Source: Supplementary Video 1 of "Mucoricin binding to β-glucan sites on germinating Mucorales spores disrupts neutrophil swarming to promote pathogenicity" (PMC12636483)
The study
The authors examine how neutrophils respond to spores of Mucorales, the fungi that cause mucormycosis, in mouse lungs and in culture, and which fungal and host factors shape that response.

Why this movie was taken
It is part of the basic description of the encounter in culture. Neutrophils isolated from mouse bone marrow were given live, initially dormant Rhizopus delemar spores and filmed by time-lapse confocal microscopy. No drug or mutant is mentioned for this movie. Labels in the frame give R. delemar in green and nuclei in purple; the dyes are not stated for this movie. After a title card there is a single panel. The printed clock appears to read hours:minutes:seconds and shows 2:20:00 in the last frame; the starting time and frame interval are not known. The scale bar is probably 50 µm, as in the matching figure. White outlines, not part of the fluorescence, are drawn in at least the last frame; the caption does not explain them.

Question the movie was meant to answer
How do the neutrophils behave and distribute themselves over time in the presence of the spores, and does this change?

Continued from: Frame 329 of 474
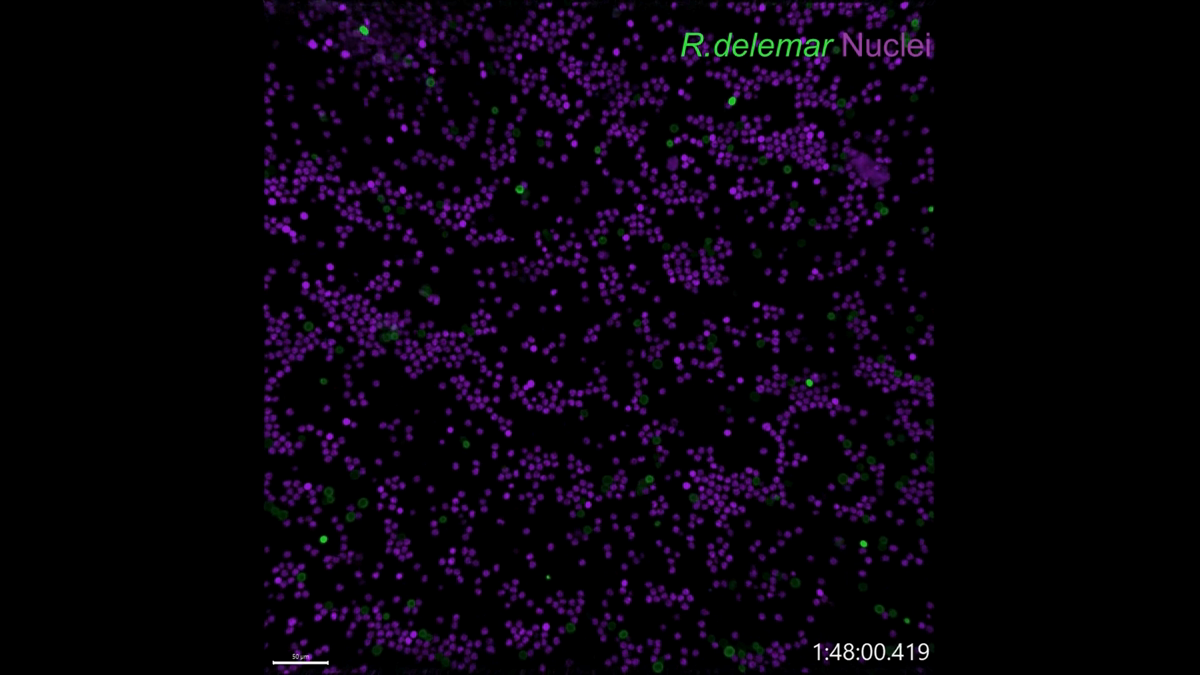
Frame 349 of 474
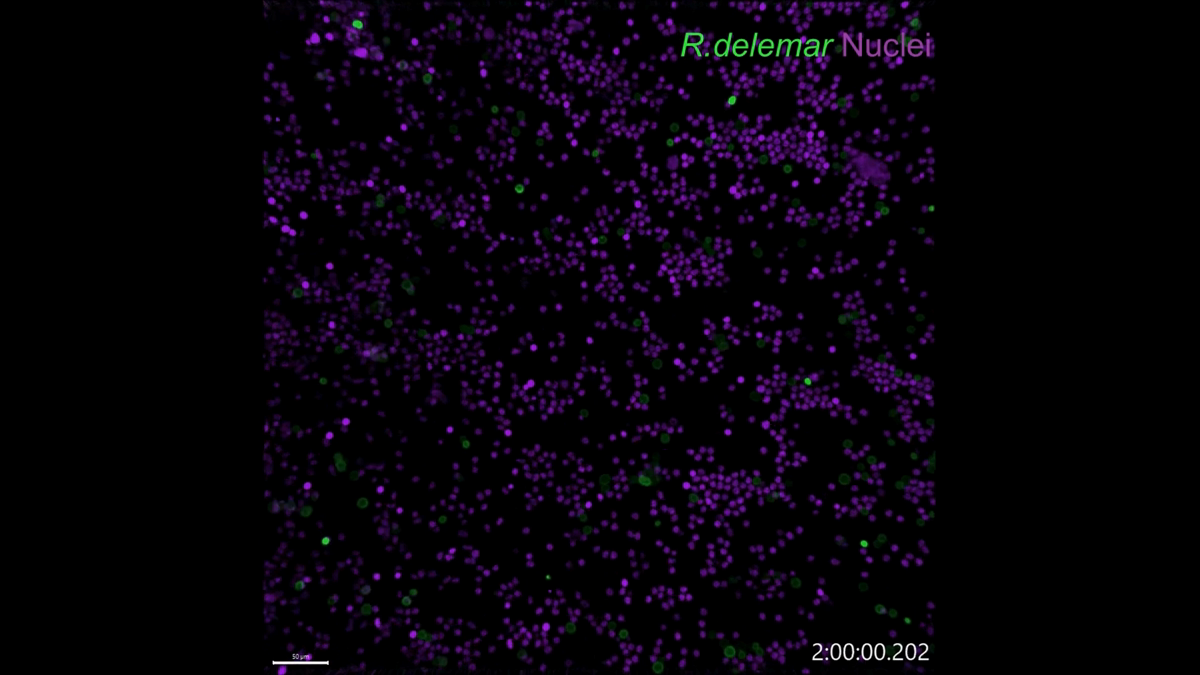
The neutrophils are now becoming motile over a second, much larger area, and the activity is spreading across the field from one side. From about 114 minutes the long-standing dense band there loses its packing and its nuclei blur, dim and spread apart; neighbouring chains follow by 120 minutes, while the opposite side stays largely in place. Over the whole field, the share of nuclei that stay put from one image to the next falls from about three quarters to just over half. The nuclei separate and shift individually, so the cells are probably letting go of one another and starting to crawl.

Brighter nuclei scattered through the affected area are more often stationary than the rest, and several spores stay fixed, which argues against stage drift. They may be dead, dying or firmly attached cells. Some faint spores in and beside the band shift 10-20 µm within two minutes, so moving neutrophils are probably carrying or pushing them.

The earlier gathering persists around the bright spore that joined it, with the ground beside it clearing of cells, as recruitment into an aggregate would do. An attractant relay could explain the spread, though release from cell-cell adhesion could contribute. No hyphae are visible.

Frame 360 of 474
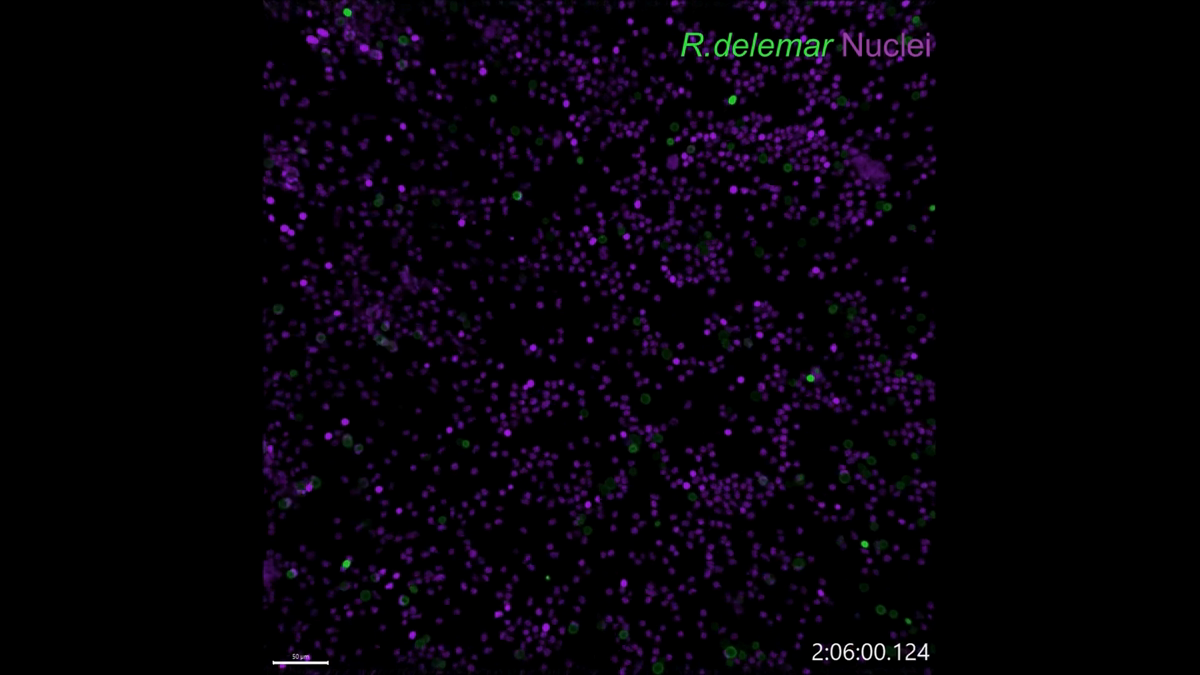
The neutrophils are now converging on local foci, the strongest evidence yet for swarming. One focus forms beside several clustered faint spores: the spores are there at 120 minutes, nuclei crowd against them by 124, and a broader, less compact aggregate remains at 126. A neighbouring packed group thins over the same minutes and leaves a gap, so it probably supplies recruits. Other gatherings with nearby spores form along the same side of the field.

Outside these foci, the compact group without a bright spore loosens, and the dense band near the long-lived diffuse patch loses its tight packing, so activation is reaching more distant cells. Their nuclei remain separate as they spread, as individually crawling cells would. Activated neutrophils probably relay leukotriene B4 from spore contacts, although death signals or adhesive clumping could contribute.

The spores' median diameter has reached nearly 8 µm, about 40% above the start. Larger, clumped and newly exposed targets could explain why cells that ignored nearby spores for so long now respond, but the timing alone does not prove it. Some isolated bright spores still gather few cells. No hyphae are visible.

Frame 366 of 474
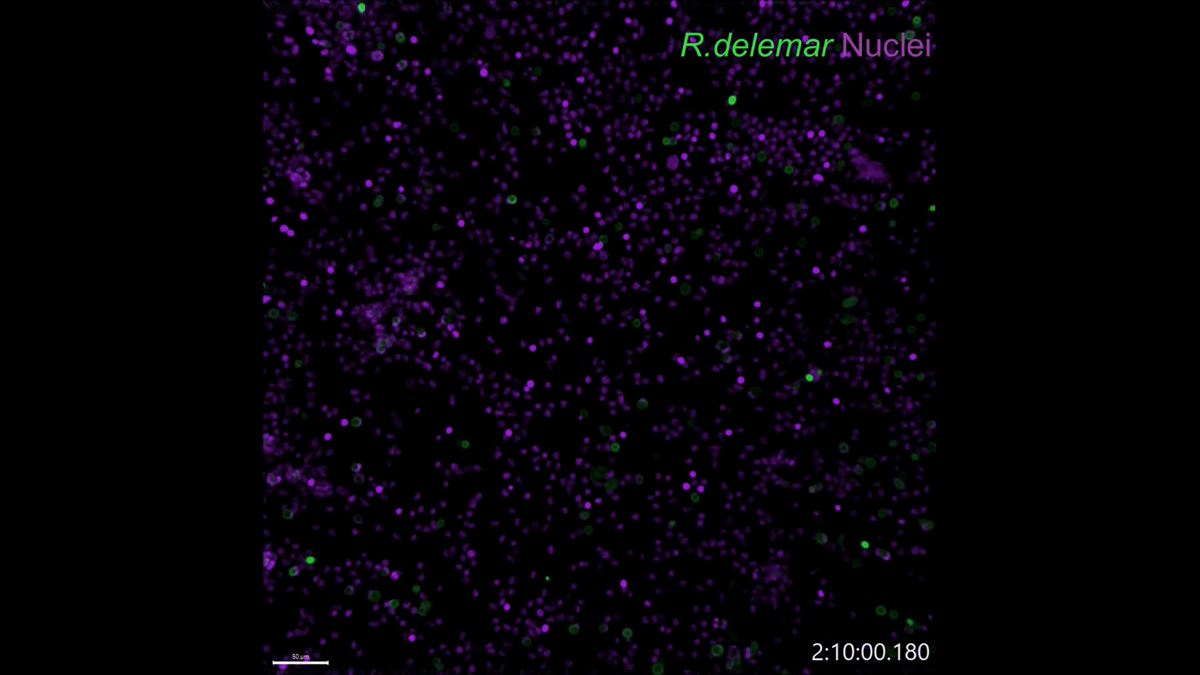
The neutrophils have switched to motility across almost the whole field. Within two minutes of 126 minutes, the packed groups and chains on the side farthest from where activity began break into separate, more evenly scattered cells, and only about a quarter of nuclei now hold their place from one image to the next. A small, tight cluster is left near the former compact group, with faint spores nearby. Activation has crossed most of the field since about 114 minutes, patchily but at something near 45 µm per minute, faster than neutrophils usually crawl. That favours a relayed signal such as leukotriene B4; relays modelled from human swarms run at roughly 100 µm per minute (PMC7781602). A shared delay before activation could look similar.

On the earlier side, the focus beside clustered faint spores becomes denser and shows two lobes while cells below it thin out, so recruitment is probably continuing. Another focus forms nearer the lower edge. A bright spore travels about 33 µm in four minutes toward a gathering at the field's edge, probably carried by a recruited neutrophil. Fixed bright nuclei nearby argue against drift. A stationary bright spore on the far side still attracts no dense ring, and no hyphae are visible.

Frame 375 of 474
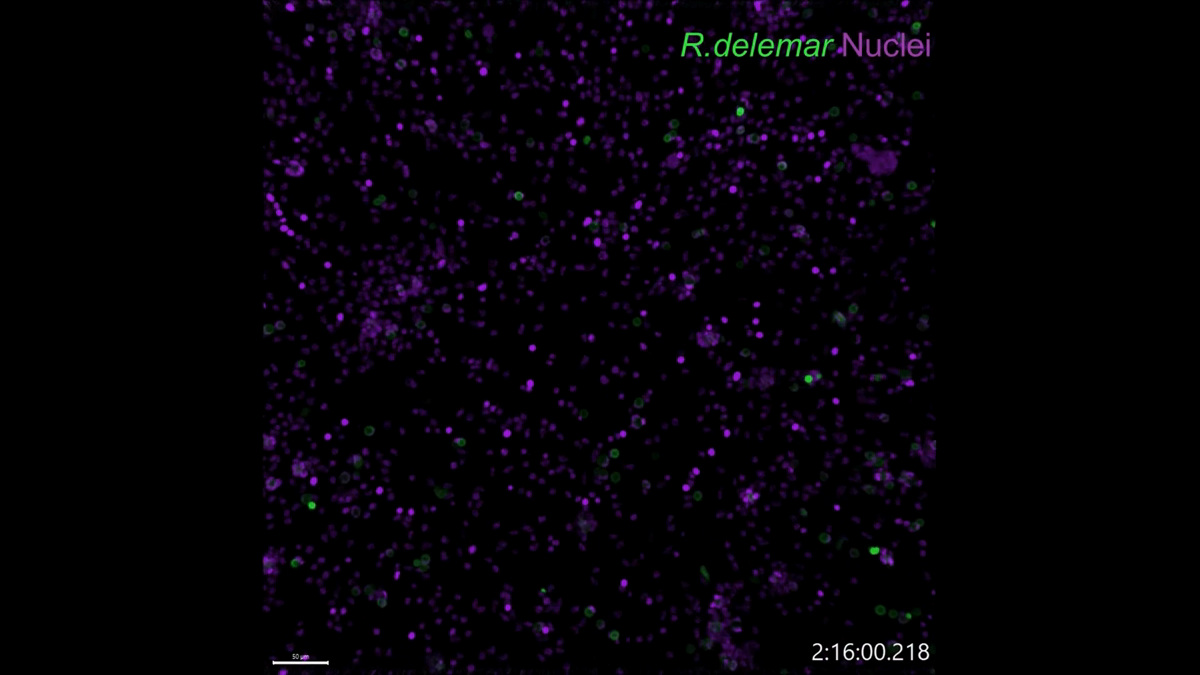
The neutrophils are now forming many small swarm-like clusters across ground where cells were scattered minutes earlier. In one, a few faint spores sit among loose nuclei at 132 minutes; by 136 the nuclei have packed into a knot about 20 µm wide and partly mask the spores. Similar knots containing or touching faint spores appear around it, while the dense band near the diffuse patch thins. Many local sources of leukotriene B4 could split the recruits this way, although adhesion between activated cells may help.

The foci are not stable: the two lobes of the large one draw apart by 134 minutes and then loosen. Cells may be drawn to competing sources or lose sensitivity to attractant.

One bright spore travels about 50 µm in six minutes, roughly 8 µm per minute, probably carried by a neutrophil. The stationary bright spore still lacks a dense ring; a hazy gathering forms about 40 µm away instead. No hyphae are visible.

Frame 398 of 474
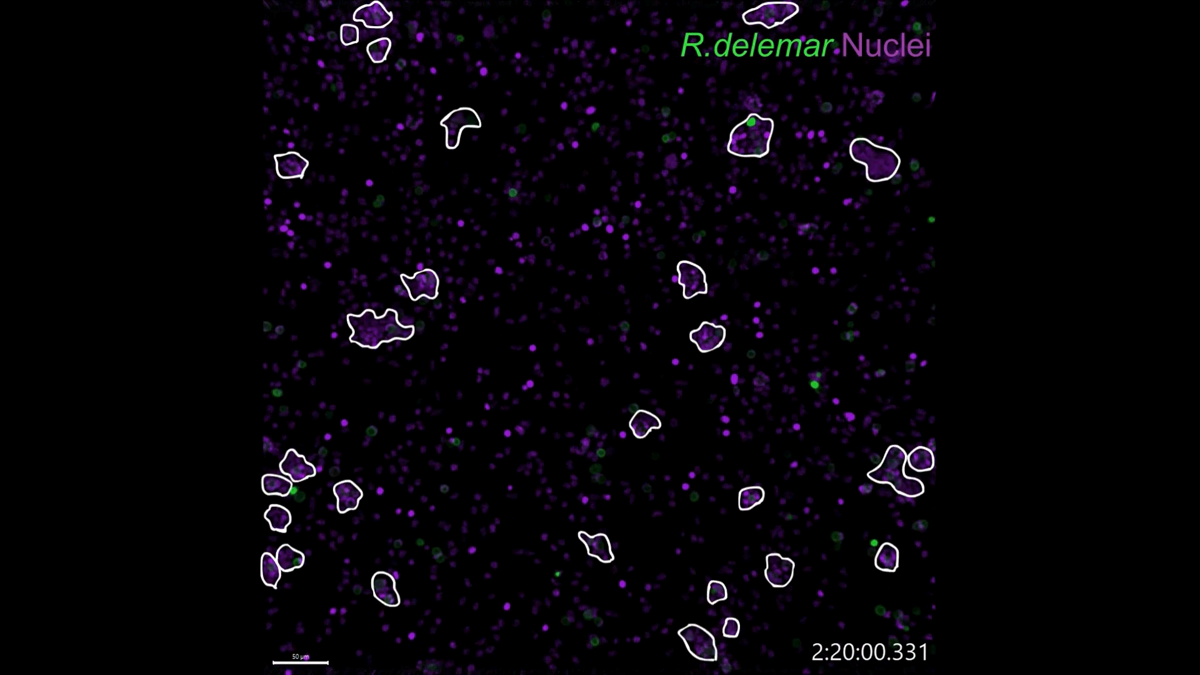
The neutrophils are consolidating into many separate swarm-like clusters rather than one dominant swarm. By 140 minutes the two lobes of the large focus stand as distinct aggregates, one tight and one broader, with cleared ground between them, as if each were drawing in its own recruits. A new knot forms among scattered cells near one edge, while a bright spore travels roughly 20 µm in four minutes toward neighbouring clusters there, probably carried. Another knot packs against the bright spore near the diffuse patch, so a single bright spore can also be a gathering point. Competing local attractant sources could limit cluster size, but cell-cell adhesion could also hold these knots together.

The clock then stops at 140 minutes. The outlines, probably the authors' marking of clusters, enclose 29 areas, including the diffuse patch present from the start, so not every one is a newly formed swarm. About 24 contain or touch a spore, against about five expected if spores lay at random, so the clusters form at spores rather than merely near them by chance. Nuclei wrap closely around several enlarged spores, as engulfing or spreading cells would. Many neutrophils remain dispersed, another bright spore still lacks a dense ring, and no hyphae are visible.

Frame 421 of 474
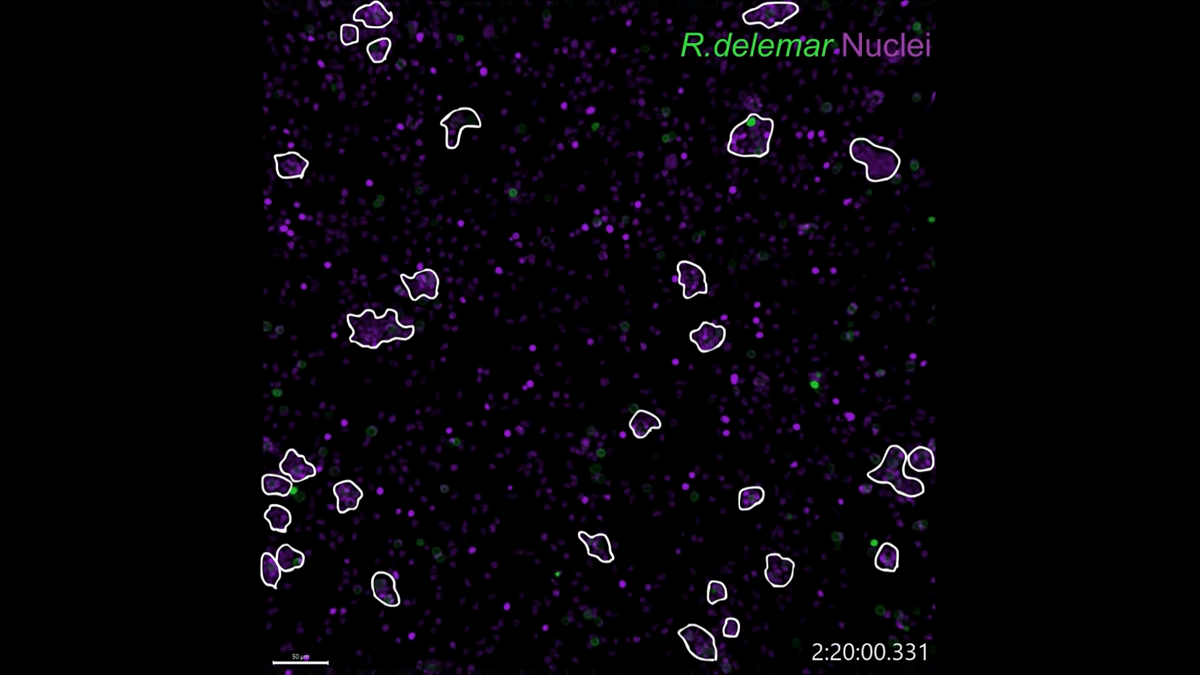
The neutrophils and spores are not being followed any further here: the clock holds at 140 minutes and every nucleus, spore and outline stays in place, so this is the last image held for viewing. The stillness therefore doesn't show that the clusters have stabilised or that recruitment has ended. Cells that were gathering, splitting and carrying spores in the preceding minutes may well have kept moving after the recording stopped.

The endpoint still supports many small foci competing for neutrophils, rather than one swarm taking over. Most outlined clusters contain or touch a spore, often a faint, swollen one half hidden by nuclei. Only about five show none in this plane; those could have a spore above or below the focal plane, or could be held together by neutrophil adhesion alone. Most spores, many of them enlarged rings that probably show a labelled wall, still lie outside any cluster, so being swollen and within reach does not guarantee a swarm. Clumping, wall exposure or simply which site signalled first may decide where cells gather.

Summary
Neutrophils crawl, engulf particles and can call neighbours with attractants such as leukotriene B4, so a local contact can become collective. Here, close to two thousand neutrophils shared a field with about 130 Rhizopus spores. For about 98 minutes they stayed in loose bands and groups, most nuclei barely moving. One bright spore travelled about 70 µm between 4 and 16 minutes, with no nucleus seen keeping pace and no crowd forming. Meanwhile the spores swelled, from a median of about 5.6 µm to 7 µm by 108 minutes and nearly 8 µm by 126. At 98-102 minutes packed cells near one edge broke ranks together and massed over faint, swollen spores; the bright spore then joined them. From about 114 minutes the bands on one side broke up, and by 128 minutes packed groups across nearly the whole field had dispersed into motile cells. These converged into many small knots, mostly on spores; some split or re-formed before the clock stopped at 140 minutes. An attractant relay probably coordinated this, but neither the signal nor its trigger is visible. No hyphae appeared.

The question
Yes, the behaviour changes: the neutrophils go from a long, mostly local phase to widespread motility, then to many separate swarm-like clusters. The movie answers the descriptive question clearly. Frames 164 and 289 show the persistent bands at 8 and 84 minutes, frame 329 the first gathering at 108, frame 360 breakup and further foci at 126, and frame 421 shows 29 outlined areas at 140 minutes, with many cells still dispersed. The clusters are linked to spores: about 24 of the 29 contain or touch one, against about five expected by chance. What starts them is not shown, since most spores lie outside clusters and there is no spore-free control. Uptake, killing and the clusters' later fate are unanswered.

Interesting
1. Activation crosses most of the field in about 14 minutes, at something near 45 µm per minute, faster than typical crawling. This could be a relayed signal; I am moderately confident, since the spread is patchy and a shared delay would look similar. Test with calcium imaging and leukotriene B4 receptor blockade, alongside spore-free wells.

2. The spores swell by about 40% before and during the switch, growth also seen in individual stationary spores and not in nuclei. Swollen Rhizopus spores release neutrophil attractants and resting ones do not (PMC5715954), so swelling might end the lag. I am confident of the swelling but only moderately of the cause. In the paper's third movie, neutrophils given β-glucan particles are already gathered at 24 minutes, consistent with exposed wall sugar being enough. Stain exposed β-glucan, and compare killed, swelling-blocked and pre-swollen spores.

3. A growing minority of nuclei brighten while the rest dim, from none standing out at 40 minutes to about 80 just before the first gathering, and nearly all of them stay put. They may be dead or dying cells, whose released signals could help start swarming, or firmly attached cells. I am fairly sure they differ, but unsure why. Add a membrane-impermeant death dye and a trap marker such as citrullinated histone, and ask whether death precedes nearby clustering.

